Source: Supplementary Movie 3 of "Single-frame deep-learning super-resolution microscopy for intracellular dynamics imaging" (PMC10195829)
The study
The authors build a neural-network method, SFSRM, that computes a super-resolution image from each single diffraction-limited camera frame, and apply it to organelles in living cells.

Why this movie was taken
It is the live microtubule (MT) example. Beas2B cells (a human cell line), with no drug treatment mentioned, express mEmerald-ensconsin, which marks microtubules (green). A 25.6 × 25.6 µm region was recorded on a Zeiss Elyra 7 in HILO mode at 100 Hz for 5000 time points (15 W/cm2). The sharp images are network reconstructions, not raw data; the coarse, pixelated halves beside them appear to be the raw wide-field input (not labelled in the frames supplied). The file is edited into parts with title cards, so it is not one continuous sequence. In the last layout, the upper left panel has three coloured boxes and a clock; the traces beside it, in matching colours, plot against time (0 to 1 s), apparently transverse position (vertical unit not printed). Below are two paired close-ups. Scale bars there 500 nm. Playback speed is not stated.

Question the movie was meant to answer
Do individual microtubules change shape, length or position over time, on what time scale, and does the arrangement of neighbouring microtubules change?

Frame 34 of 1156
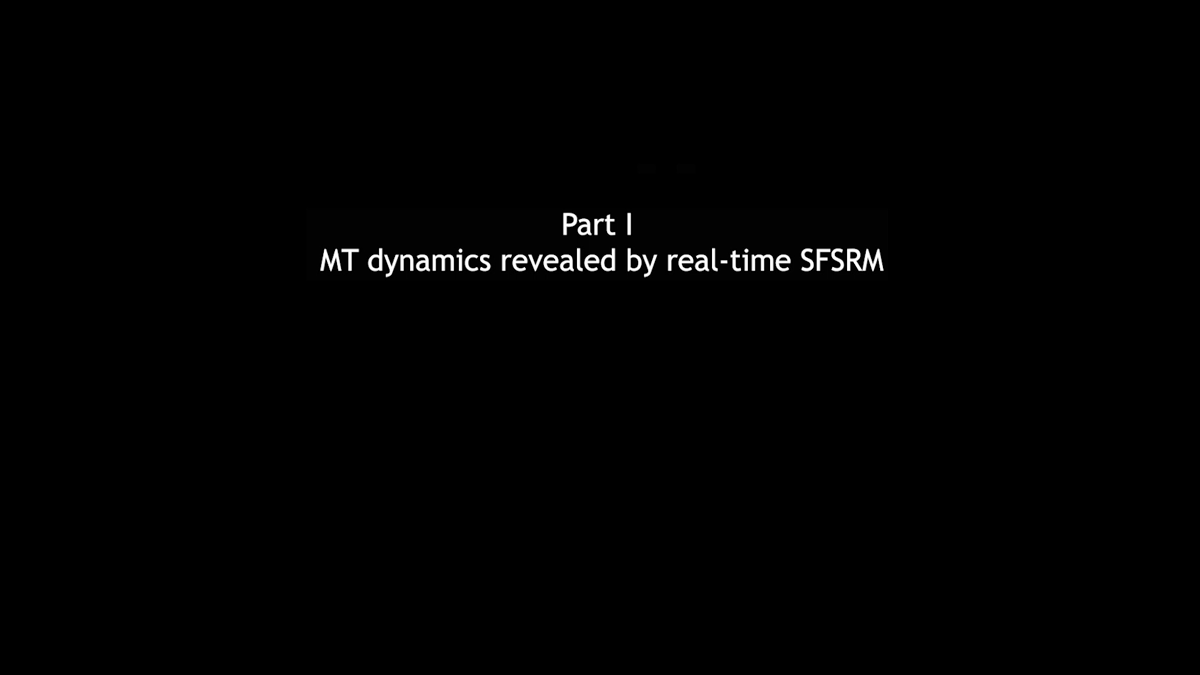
Beas2B cells, a human bronchial epithelial line, hold a network of microtubules: hollow tubes about 25 nm wide, built from tubulin dimers, which stiffen the cytoplasm and serve as tracks for kinesin and dynein. In other work, plus ends grow by adding GTP-tubulin at roughly 0.1 to 0.3 µm/s and shrink faster after catastrophe, so length changes take seconds. Bending and sideways shifts can be much quicker, because motors, moving organelles and actomyosin push on filaments that the surrounding elastic cytoskeleton holds in place; thermal forces add smaller fluctuations.

The cells express mEmerald-ensconsin. Ensconsin (MAP7) binds along the microtubule wall, so the label reports the whole lattice rather than growing tips alone. It also helps recruit kinesin-1 in other cells, so high expression of a full-length or active form could alter the behaviour being measured. Sampling every 10 ms for 50 s should capture both fast sideways motion and slower growth or shrinkage, and show whether neighbouring filaments cross, bundle or separate.

No microtubule is visible yet: this frame is only the title card for Part I, on MT dynamics. The network's starting arrangement therefore remains unknown, and nothing can yet be said about its motion.

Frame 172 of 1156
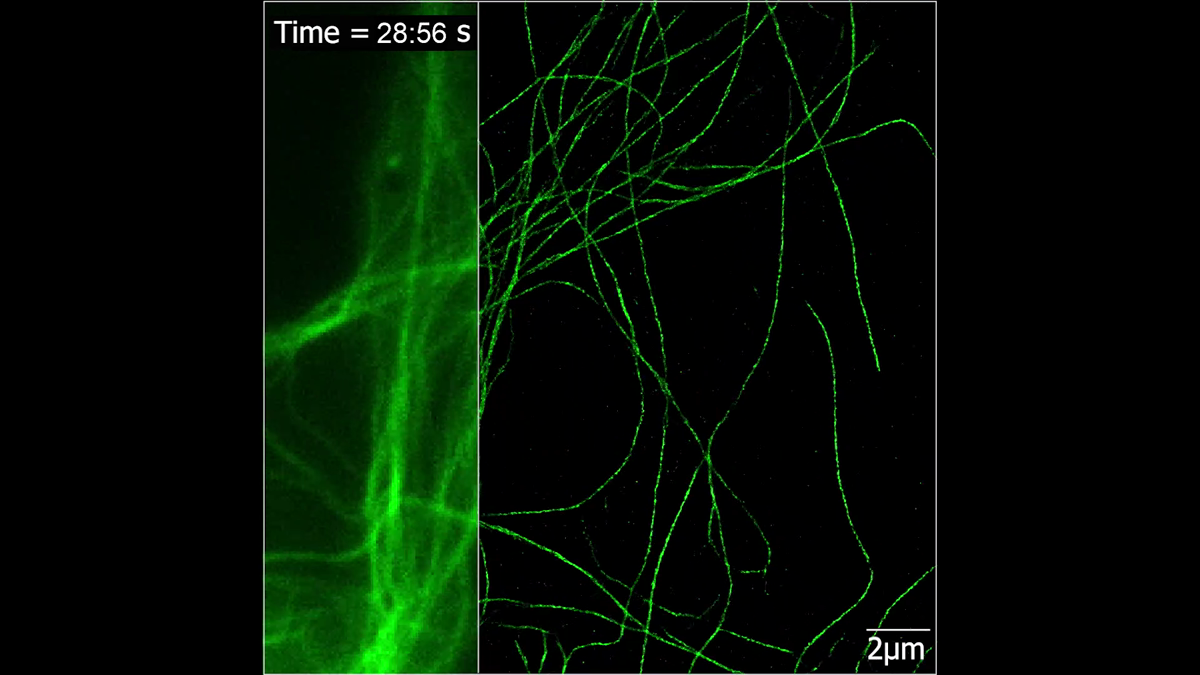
The microtubule network largely keeps its arrangement over about 14.5 s (clock 04:48 to 28:56; the last field appears to count 10 ms frames in sixties). Two thick bundles converge at one side of the region and stay linked by the same crossing filament, while sparser, mostly single microtubules occupy the opposite side. The filaments that seem to emerge are being uncovered by the advancing reconstruction, not polymerising. Length does change at one isolated end in the sparse area: it advances by a little under 1 µm, about 0.06 µm/s, while the neighbouring free end stays within a few tenths of a micrometre. The first end is probably growing slowly, below the rates I gave; the second is probably paused or stabilised.

Many filaments curve within a few micrometres. Isolated microtubules stay nearly straight over such distances under thermal forces, so motors, actomyosin or obstacles probably bend them and the cytoplasm holds the curves. One hooked end looks rounded, then more angular beside its neighbour, possibly local bending, although its faint signal could be reconstructed differently each time. Sampled seconds apart, these views cannot rule out faster sideways motion.

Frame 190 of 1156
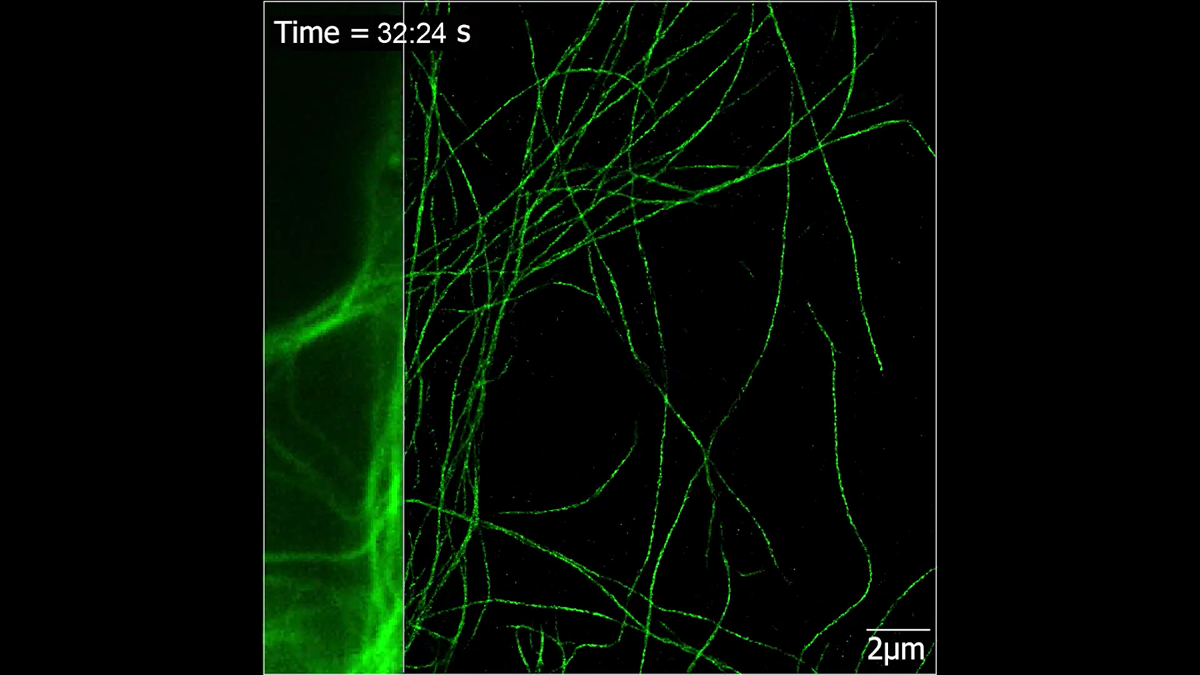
Over these 2.1 s the microtubules mostly hold their course, consistent with a lattice supported along its length by the surrounding cytoplasm and neighbouring filaments. The isolated ends in the sparse area stay put, as even the slowly growing one should over so short a time, and the long filaments keep the same crossings, so neighbours have not clearly separated or bundled.

The arched microtubule seems to lose its upper stretch, but it has not depolymerised. That stretch disappears and returns repeatedly, once recovering more than a micrometre in about a quarter of a second, far faster than known microtubule growth. Its weak signal is probably reconstructed intermittently, perhaps because that part tilts slightly out of focus. The hooked end also comes and goes, which weakens my earlier suggestion of local bending.

One dense bundle now resolves into many microtubules that converge, diverge and cross, with the linking filament passing across them. They need not all be tightly crosslinked; motors or MAPs could hold some together, but this view cannot show that.

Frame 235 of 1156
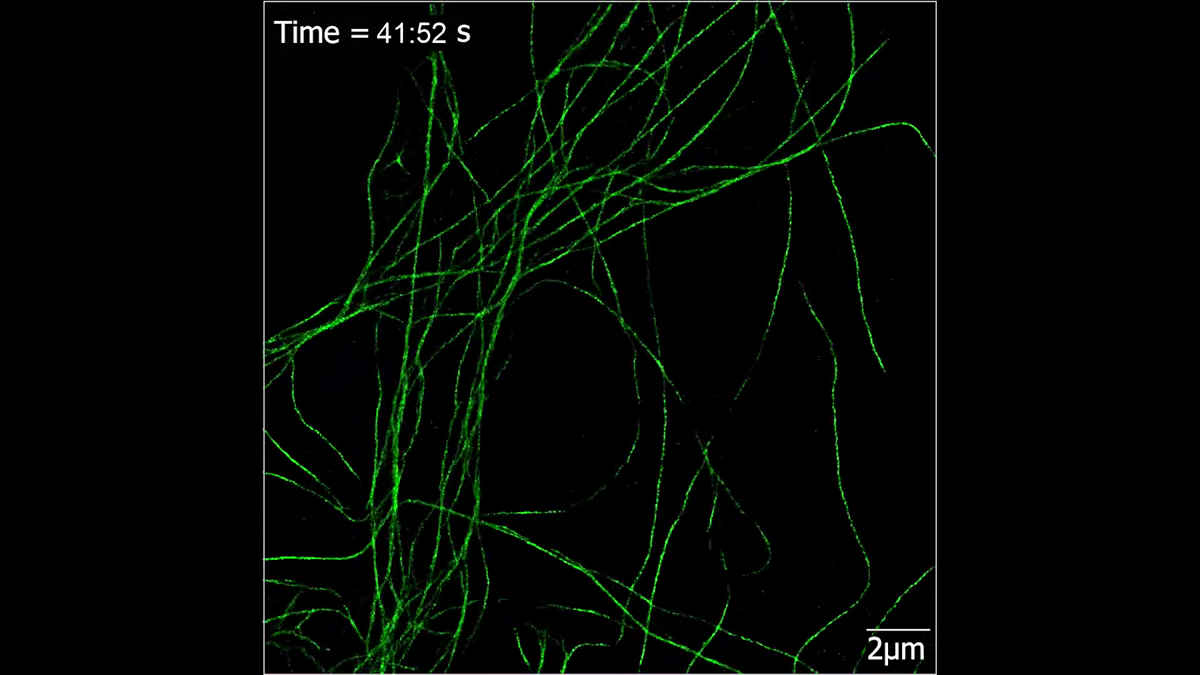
The microtubule network keeps its layout through another 5.7 s, with remodelling confined mostly to small shifts. The free ends in the sparse area move by at most a few tenths of a micrometre, back and forth. Steady growth at the rates I gave would have added about 0.6 to 1.7 µm, so those ends are paused or, like the one I saw advance earlier, growing too slowly to show over such a short time.

The fully uncovered side shows curved single microtubules beside the dense bundle, already present as blurred lines in the raw input. One bends sharply on entering the bundle and seems to continue as the linking filament; crosslinks or crowding may hold that S-shape. The linking filament itself briefly resolves into two strands, so it probably contains several microtubules.

The hook has reappeared as the same rounded curl, so I now favour a stable bend, intermittently reconstructed. Some long microtubules bow sideways slightly, but these sparse views cannot time that motion.

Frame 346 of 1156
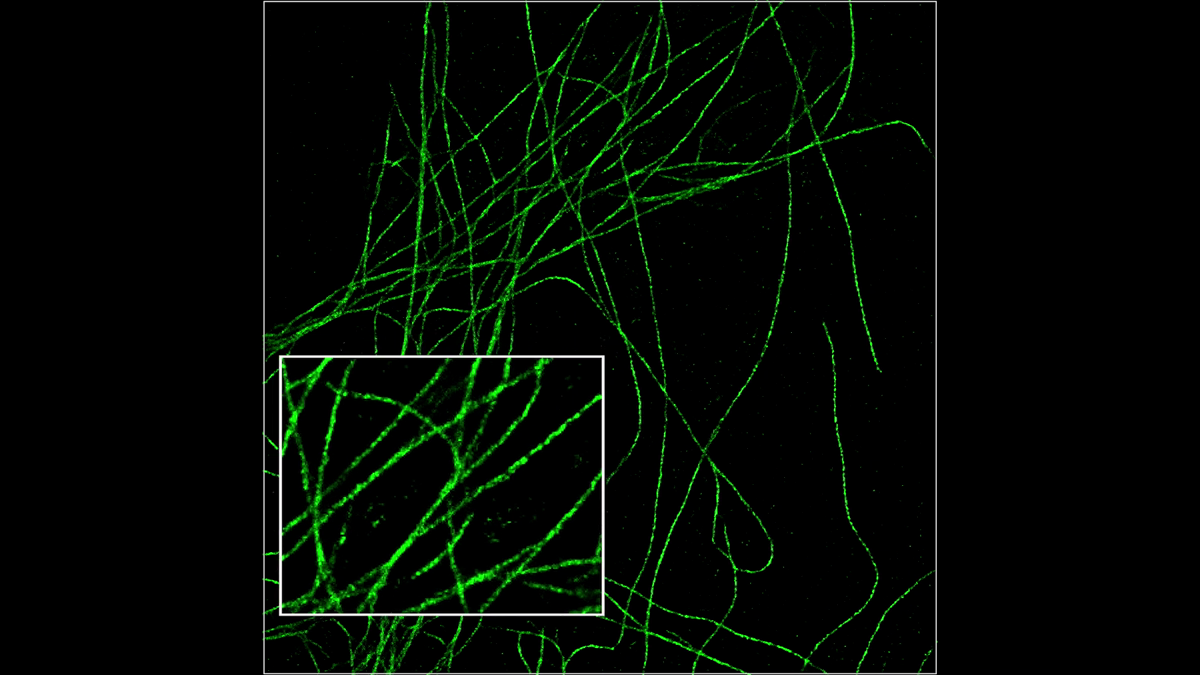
The microtubules show no resolvable motion in this new part, apparently one held view, so their bending cannot yet be measured. The network's layout fits the earliest raw views of Part I better than the later ones, so this is probably the start of the recording rather than its end.

The main layout is the same: the bundles, the linking filament and the free tip beneath the upper right crossing all keep their places. The arched microtubule, patchy at 45:44, is continuous here past the crossing into the hook. This supports intermittent reconstruction rather than depolymerisation, and suggests that arch and hook belong to one long, strongly curved filament.

The isolated upper end in the sparse area stands about 1 µm short of where it lay late in Part I. If this view is the start, that end grew by about 1 µm over some 20 s, near 0.05 µm/s, and nothing here points to shrinkage. A second end beside the hook is also shorter here, but its signal came and went before, so a missed faint stretch is possible.

Several long filaments also lie a few tenths of a micrometre sideways, consistent with bending or drifting in an elastic network. The enlarged region holds closely crossing microtubules, where relative movement should be easiest to judge.

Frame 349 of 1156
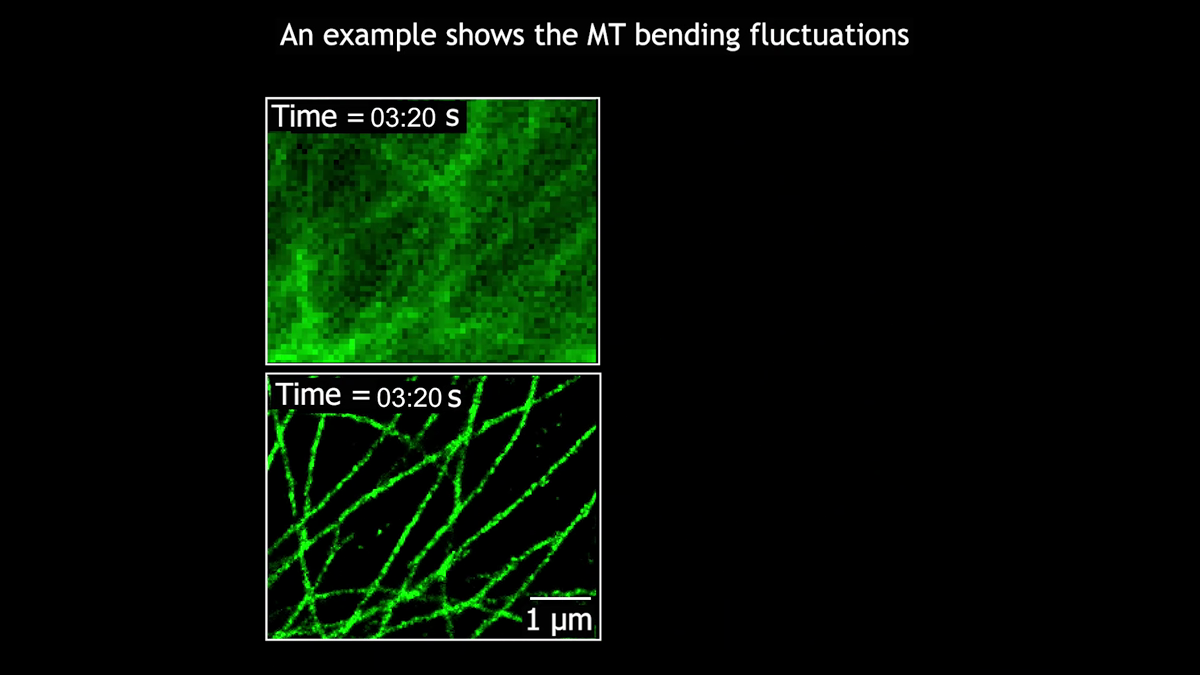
Neighbouring microtubules have come apart within about 2 s (clock 00:00 to 03:20, which is 200 frames of 10 ms), the first clear local rearrangement. At the start, several filaments converge and run together as one thick strand. By 03:20 that strand has opened into separate lines, and the long diagonal microtubule has swung about half a micrometre sideways, joining the others farther along. The strong streak in the raw input weakens too, so the separation is probably real.

Such long stretches shift without needing to depolymerise, so bending or sliding is likelier than growth or shrinkage. Motors, a passing organelle or actomyosin could supply the force. Any links between these filaments must be weak or transient, if they exist. A curved microtubule now crossing the base could have moved in, grown, or become detectable.

This refines my impression of mostly small shifts: overall layout persists while local contacts change. The average is about 0.25 µm/s, but two time points cannot show peak speed or back-and-forth fluctuation. The earlier held view matches this clip's zero time, so it is indeed the start.

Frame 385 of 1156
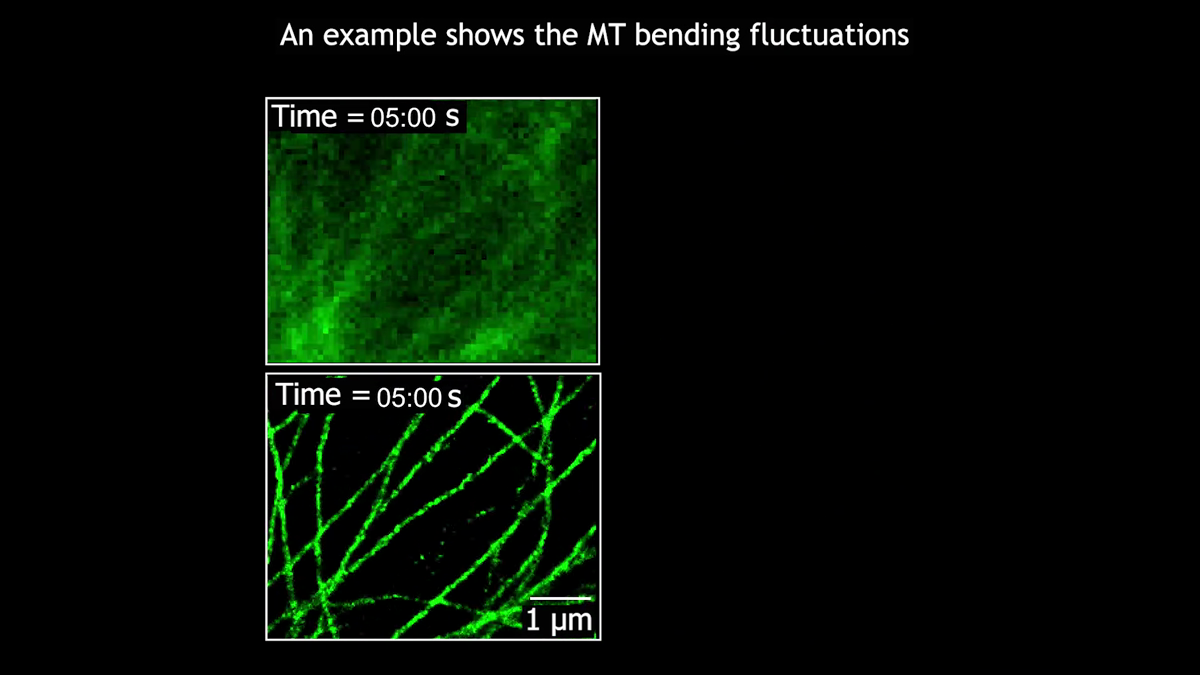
The microtubules here reorganise by bending and sideways displacement, repeatedly trading neighbours. Filaments near the left side gather into a thick strand by 33:20 (about 20 s), opening a microtubule-poor space beside it, then fan into separate lines by 55:00 (about 33 s). Such reversible contact argues against firm crosslinking along their length. Steep filaments on the other side appear to shift about a micrometre or more outward, while the lower left crossing stays nearly fixed, so local forces, not whole-field drift, are likely. Motors or a moving organelle could push them, but neither is labelled.

The curved microtubule across the top can be followed one to two micrometres farther by 23:20 (about 14 s) and continues around its bend by 33:20; the raw input shows the arch too. It was already in place at the start, where its far part lay against a steep neighbour, so peeling away from that neighbour explains the change at least as well as growth; sliding or better detection could also contribute.

The clock passes 60 rather than restarting, because the layout continues. Counting 10 ms frames in sixties, the stated 5000 frames would end at 83:20, so these exchanges of neighbours take seconds to some tens of seconds.

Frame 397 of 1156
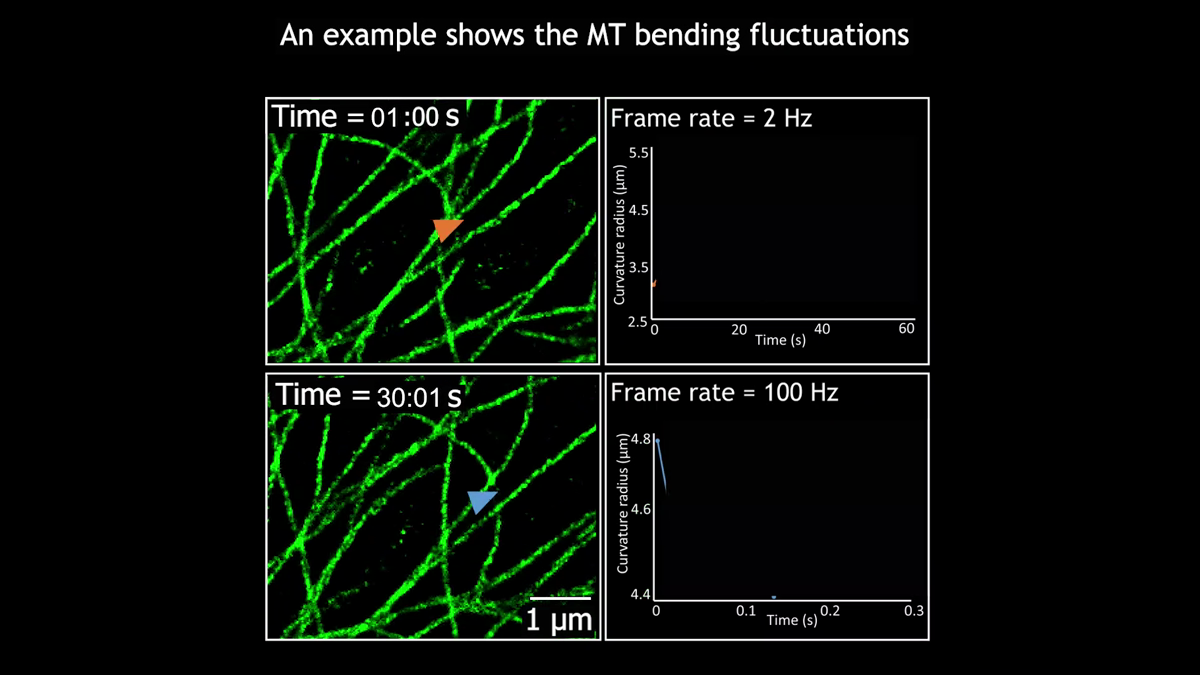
Before the cut, the microtubules keep changing contacts. By 08:20 a thick strand forms beside the bowed filament and persists to 20:00, with the raw streak there strengthening too. A second microtubule may have joined it, or the bow may have partly straightened. The curved filament beside it fades at its lower end, so depolymerisation cannot be told from weak detection. After one rollover, 20:00 is 48 s, fitting the 50 s recording, and this strand formed within about 2 s.

The new view marks tightly curved microtubules at two sampling rates. A smaller radius means stronger bending. The 2 Hz trace starts near 3.2 µm and rises slightly; the 100 Hz trace falls from 4.8 to about 4.65 µm in 10 ms, with no obvious shape change. Bending that quickly is physically plausible, through thermal or motor-driven forces, but a 3% change could be fitting noise.

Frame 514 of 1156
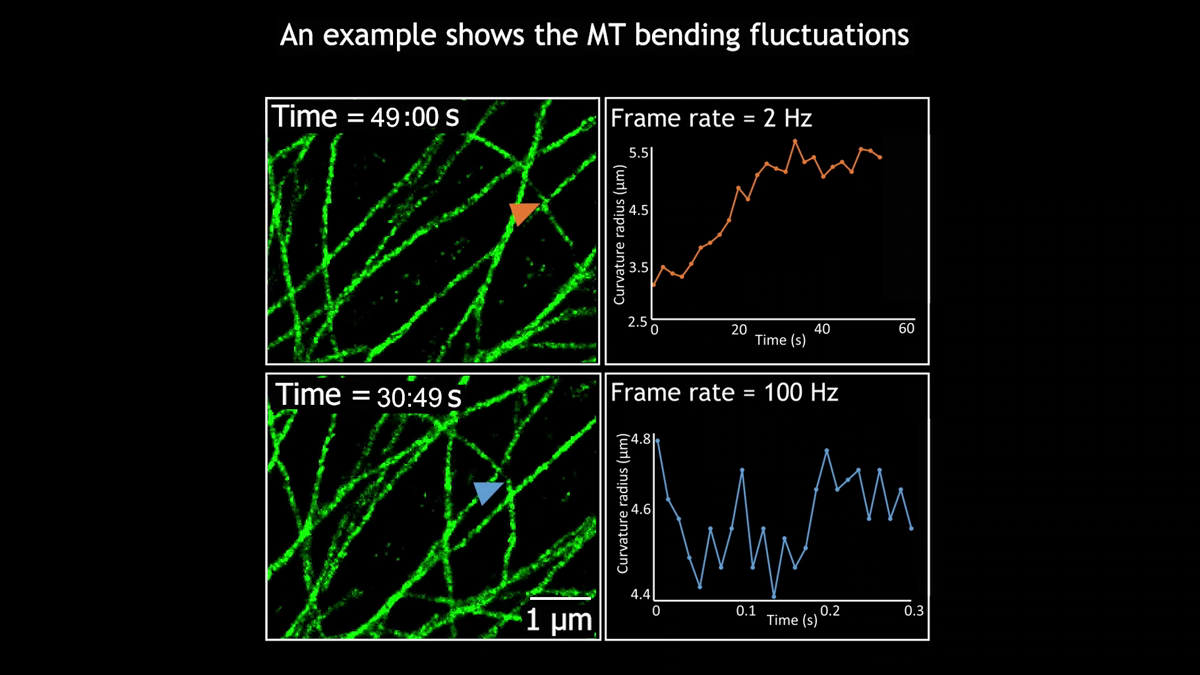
The marked microtubule slowly unbends while moving sideways. Between 01:00 and 17:00, its arch leaves the steep neighbour it lay against and moves outward by roughly a micrometre. The plotted radius rises from about 3.2 to 5.3 µm in some 25 s, then fluctuates around that level. At constant stiffness, stored bending energy per length falls by nearly two thirds. A free microtubule a few micrometres long should relax much faster, so its links, motors or the viscoelastic cytoplasm probably yield gradually. In a kidney epithelial line, dynein bends microtubules against pinning points that last under a minute, and the bends relax when these release (PMC4790857); a similar release is possible here but no pin is visible. The later outline is less certain, because the arch fades and overlaps other filaments around 33:00.

At 100 Hz the arch stays in place, with its radius wandering between 4.4 and 4.8 µm without clear drift over 0.3 s. The initial fall continues over about 50 ms, so I lean less towards pure fitting noise; thermal or motor-driven jitter is plausible, though single-point jumps could still be noise.

The fast view's geometry and radius match the slow one near 17:00 rather than 30:00, so these clocks cannot be compared directly.

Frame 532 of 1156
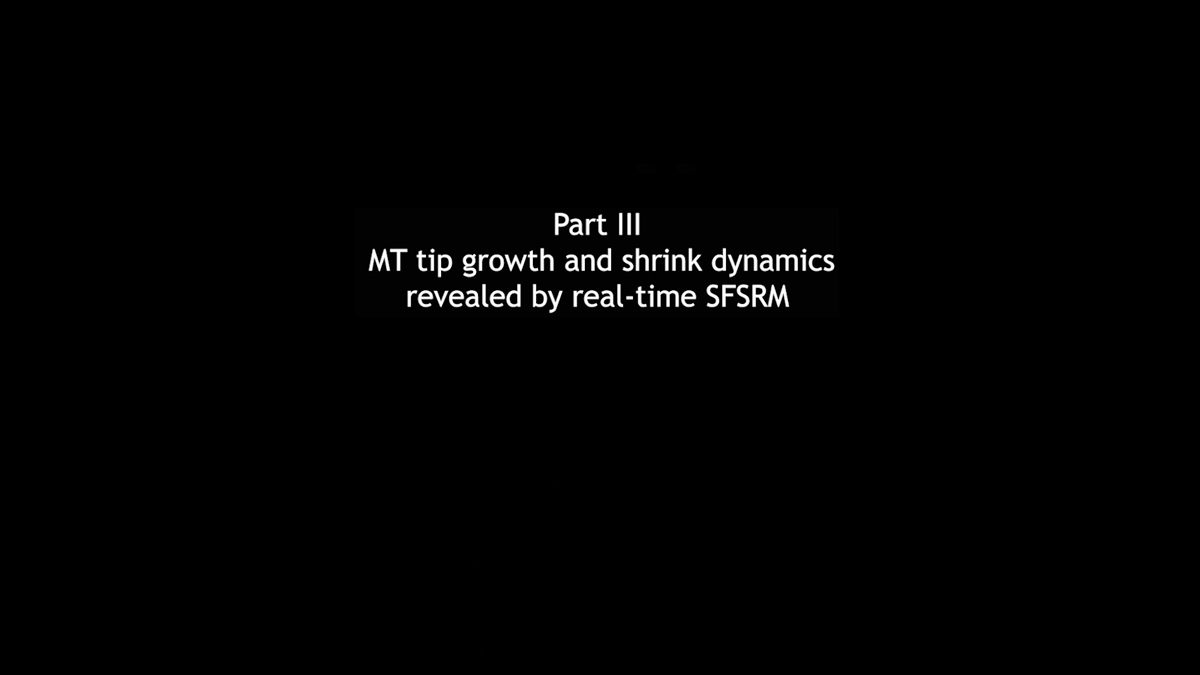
The microtubules show no further change: the bending views stay held on their last images, and the movie then moves to a title card for tip growth and shrinkage. The bending record therefore ends with the slow arch at a radius of about 5.4 µm, still on its plateau, and the fast one jittering around 4.6 µm. The slow trace has points roughly 2 s apart, not the 0.5 s that 2 Hz implies, and its axis runs about a tenth longer than the clock, so the unbending is timed only to within a few seconds.

The coming part can test whether the isolated end that advanced in Part I was really growing. A growing microtubule should extend its end while the rest of its lattice stays put, whereas a sliding one carries its bends and its other end along. In HeLa cells, MAP7 loads onto newly grown ends with a delay (PMC7710357), so the label may trail a fast-growing tip.

